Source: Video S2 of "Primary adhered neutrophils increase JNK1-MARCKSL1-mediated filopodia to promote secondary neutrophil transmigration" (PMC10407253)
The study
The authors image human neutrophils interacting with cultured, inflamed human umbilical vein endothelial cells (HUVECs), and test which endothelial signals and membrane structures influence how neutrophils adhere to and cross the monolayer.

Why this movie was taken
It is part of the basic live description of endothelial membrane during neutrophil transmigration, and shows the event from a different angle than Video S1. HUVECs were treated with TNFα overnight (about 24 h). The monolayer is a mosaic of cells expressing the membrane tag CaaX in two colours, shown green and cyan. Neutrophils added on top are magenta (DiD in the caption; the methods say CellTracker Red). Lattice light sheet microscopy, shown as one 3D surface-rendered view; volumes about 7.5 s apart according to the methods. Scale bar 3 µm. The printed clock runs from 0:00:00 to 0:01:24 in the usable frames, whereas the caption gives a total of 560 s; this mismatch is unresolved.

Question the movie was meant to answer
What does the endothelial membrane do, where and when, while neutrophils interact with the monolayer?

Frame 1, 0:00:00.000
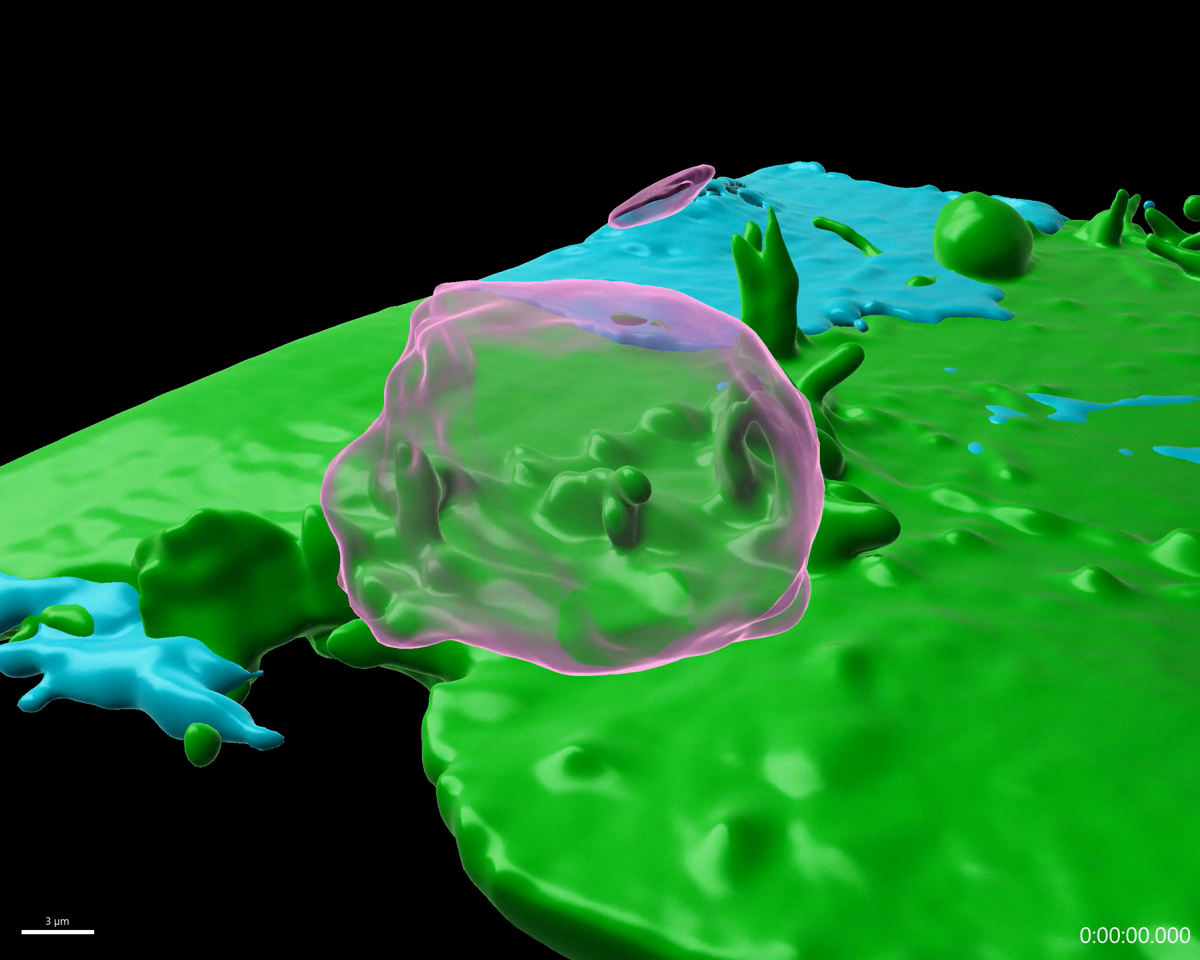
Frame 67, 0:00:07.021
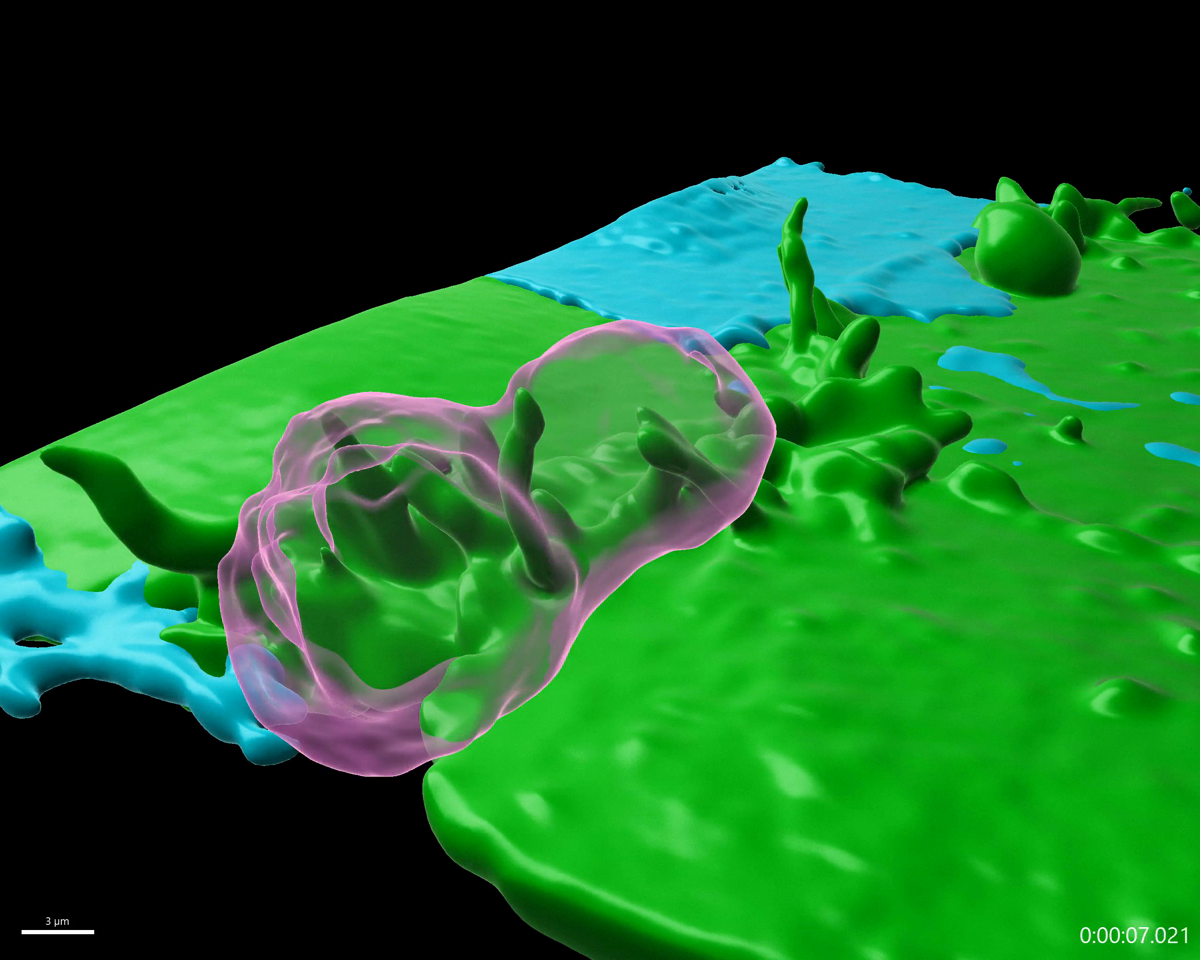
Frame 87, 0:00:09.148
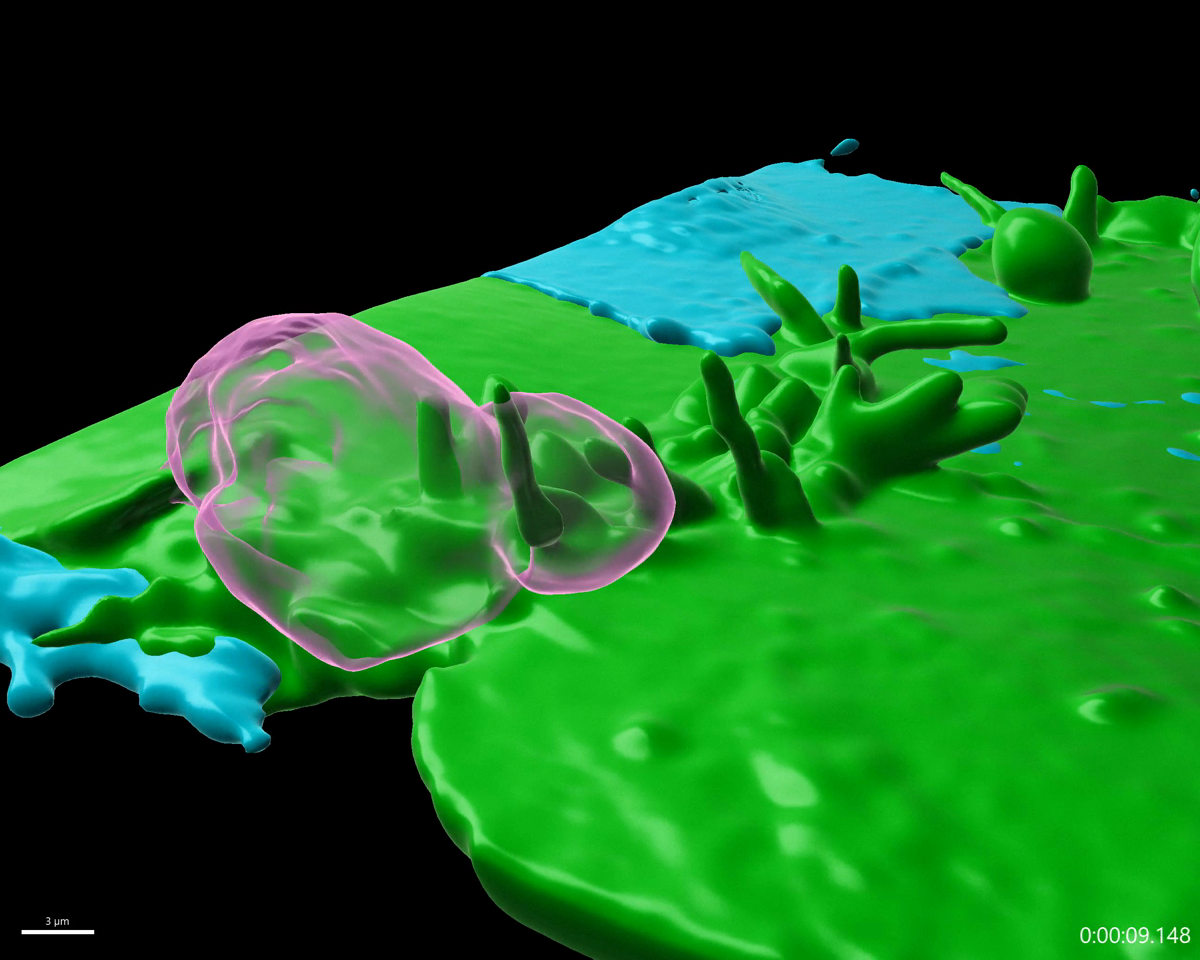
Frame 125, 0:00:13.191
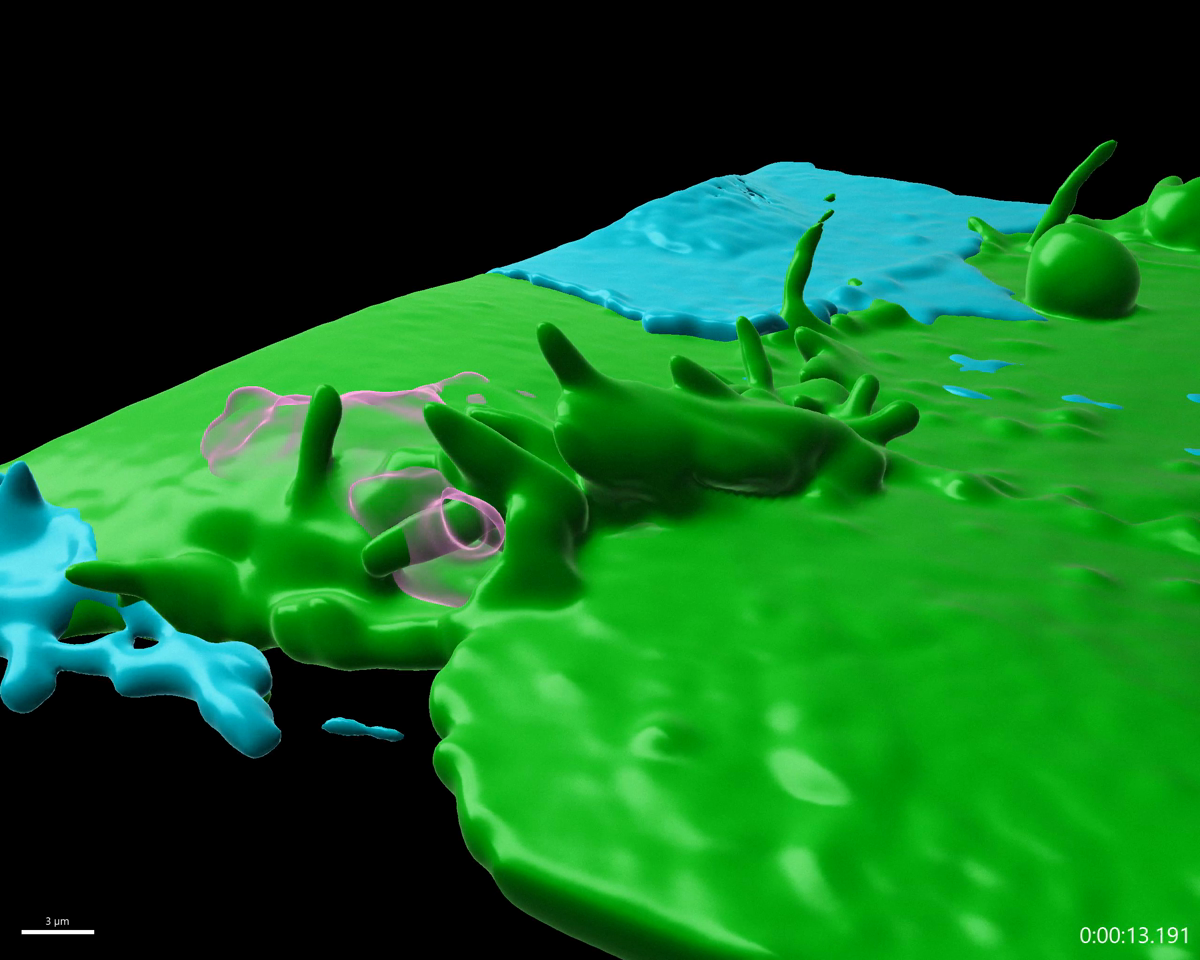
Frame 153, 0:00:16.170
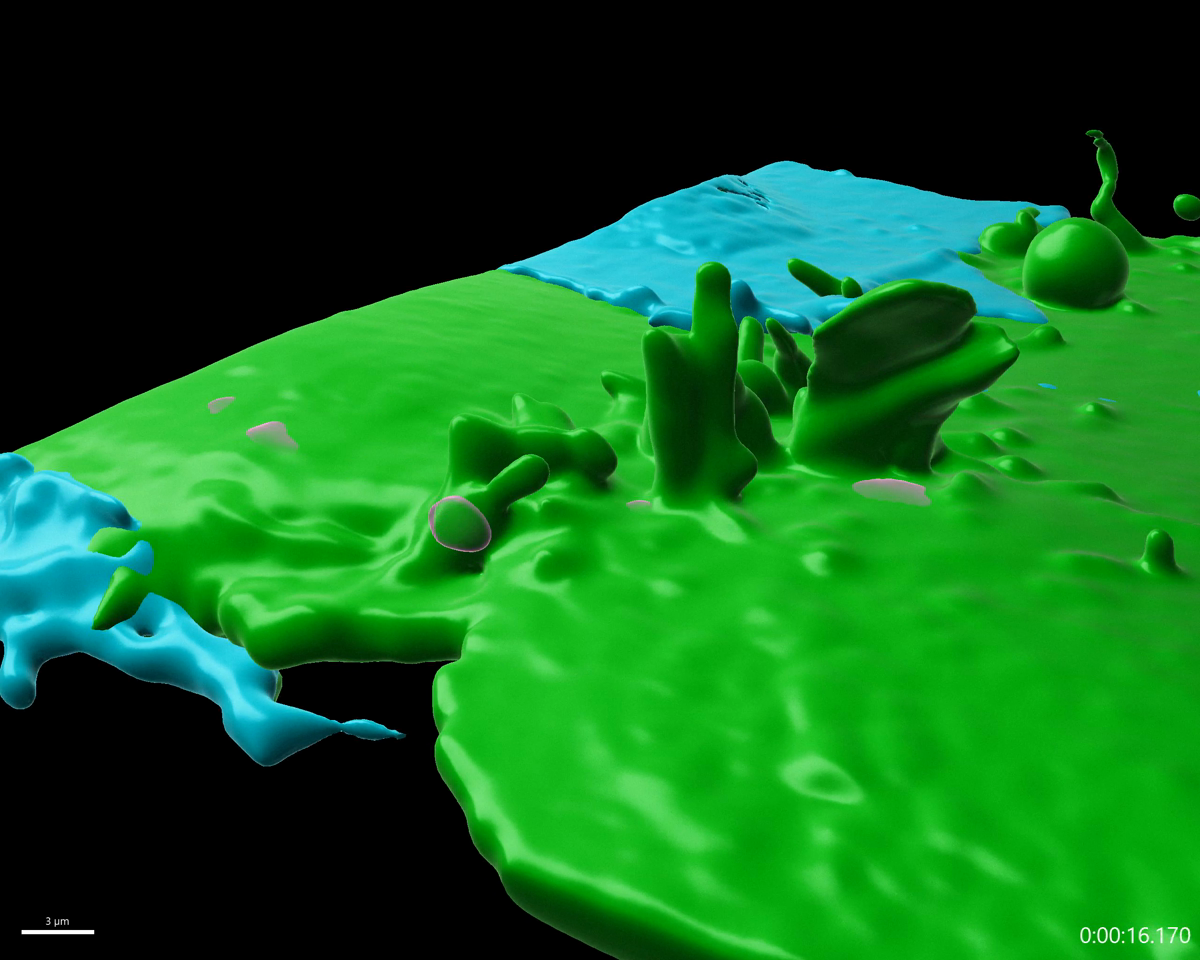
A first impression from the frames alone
The 'open' notch may be an untagged third endothelial cell, making this a multicellular corner rather than a hole. The notch stays dark for the whole movie, several hundred real seconds on the stretched clock. The long cell margin facing it stays blunt and sends no sustained lamella into it, although the same cell protrudes vigorously a few micrometres away. A free endothelial edge usually spreads into open space. A neutrophil lobe overlaps the notch near frame 67, and a newly arrived neutrophil spans it near frame 407. Thin processes and detached membrane pieces also lie within it without visibly sinking. All this would fit an untagged cell filling the space, since a tagged mosaic can include cells with little or no label. The notes read the notch as a gap or thin membrane. If it is a cell, the statement that crossing avoids the larger gap loses its meaning, and both probable crossings lie close to a point where three or more cells meet. In other work neutrophils often favour tricellular corners. The dark identity is inference.

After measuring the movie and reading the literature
Dark bay cut by the image edge
In this one recording, the dark area beside the labelled vessel-lining cells is cut off by the edge of the imaged block, so it cannot be identified as a hole or an unlabelled cell, and at both neutrophil crossings seen, labelled cells of both colours appear at the opening.

The test that would decide this, raw volumes at low threshold or a stain of every endothelial cell, cannot be run on the published files. What fills the dark notch is therefore untested, and the count is one bay in one field.

The first reader proposed that the notch beside the green margin is an untagged third cell, making the crossing area a multicellular corner. The dark region is present in 85 of 85 volumes and is true zero where empty, like the sky. These are thresholded surfaces, so bare glass, a thin lamella and an unlabelled cell all look alike.

Video S1 shows the same volumes more widely. The cyan and green cells end along the front of the imaged block and the notch opens onto it. It is a bay of unknown extent, not an enclosed space. Nor is it static: its projected area nearly doubles as the cyan lobe withdraws, leaving beaded remnants. The margin looks blunt and roughly moves with the sample, but drift estimates ranged from +111 to +191 px and residuals are 33-45 px. The larger value would imply several micrometres of advance, so stillness is weakly supported.

Neutrophil overlap does not reveal a floor. The frame 407 cell lasts one volume and is shaded like a truncated one, so it is probably cut by the volume edge. Frame 161 is another brief overlap. Overlap in perspective is not contact.

At 2 of 2 crossings seen (frames 115 and 735-745) the neutrophil is at a green-edged opening with a cyan floor. Both labelled colours are at the exit, consistent with the authors' earlier report of neutrophils passing beneath a protruding cell. Against reading too much into this: the floor is not visible at frame 105, and cyan also shows beside the ridge with no crossing at 397-415. These two events do not require an unseen third cell, but do not exclude one nearby.

Puromycin selection and a 1:1 mix of stably expressing cells make an unlabelled cell less likely, without excluding a dim one. The word monolayer argues the other way. My judgement is a gap about 50%, a third cell about 30%, a hidden lamella about 15%.

The paper's text and Figure 1A, the figure of this experiment, do not discuss the region. Tricellular crossing and TNF-induced gaps are already reported. The bay's visible shape is limited by cropping and thresholding, its identity is undecidable here, and nothing new is established.

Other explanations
A) Untagged or dim third endothelial cell (about 30%). For: blunt margin; label strength can vary so a dim cell falls below the surface threshold; monolayer culture. Against: puromycin selection; nothing rendered reveals one (expected anyway if it is unlabelled). Not testable here.
B) Thin lamella of the tagged cells below threshold (about 15%). For: surfaces drop thin or dim structures, and cyan tongues break into beads. Against: the rendered margin is thick-edged.
C) Cropping or deskew padding as sole cause (about 5%). For: the bay opens onto the front of the block; the companion paper says deskewed slices are zero-padded. Against: labelled pieces and neutrophils project inside it. Cropping does limit its visible extent.
Secondary claim, that a multicellular corner hinges on the notch: not shown. At 2 of 2 crossings seen (frames 115 and 735-745) a green-edged opening with a cyan floor is visible. Limits: n = 2, one field, judged by eye; at frame 105 no cyan floor is visible; cyan patches also show beside the ridge at 397-415 when no neutrophil is crossing, so exposed cyan is not specific to crossing. Distance from the bay was not measured in 3D, and a third cell nearby is not excluded.

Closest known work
Nearest: PMC8437435 (Arts 2021, passages and Methods opened): same group and LLSM mosaic; neutrophils cross under the protruding cell at an asymmetric two-cell junction. Same: two-colour overlap at the exit. Differs: no unlabelled-cell corner in the passages read.
PMC12454053 (Kipcke 2025, passages opened): TNF-induced gaps and lamellipodia; neutrophils cross at VE-cadherin-poor gaps and tricellular junctions. Differs: has a junction label, lacking here.
PMC11294460 (Liaqat 2024, passages opened): dendritic cells cross at lymphatic multicellular junctions; cites Burns 1997, Wang 2006 and Gorina 2014 for tricellular sites in blood endothelium. Burns 1997 itself was not found in the open set.
Left as new: nothing established.

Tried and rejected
Raising gain in the notch (empty pixels are 0). Single-patch drift tracking (+191 px, scores down to 0.1) was replaced by median patch flow with an injected-shift control, which still disagreed between regions in y. Neutrophil overlap as a support test: projection and clipping confound it. Two-view height recovery: not attempted, for lack of reliable matched landmarks. Video S3 as a control: no mosaic, no neutrophils.

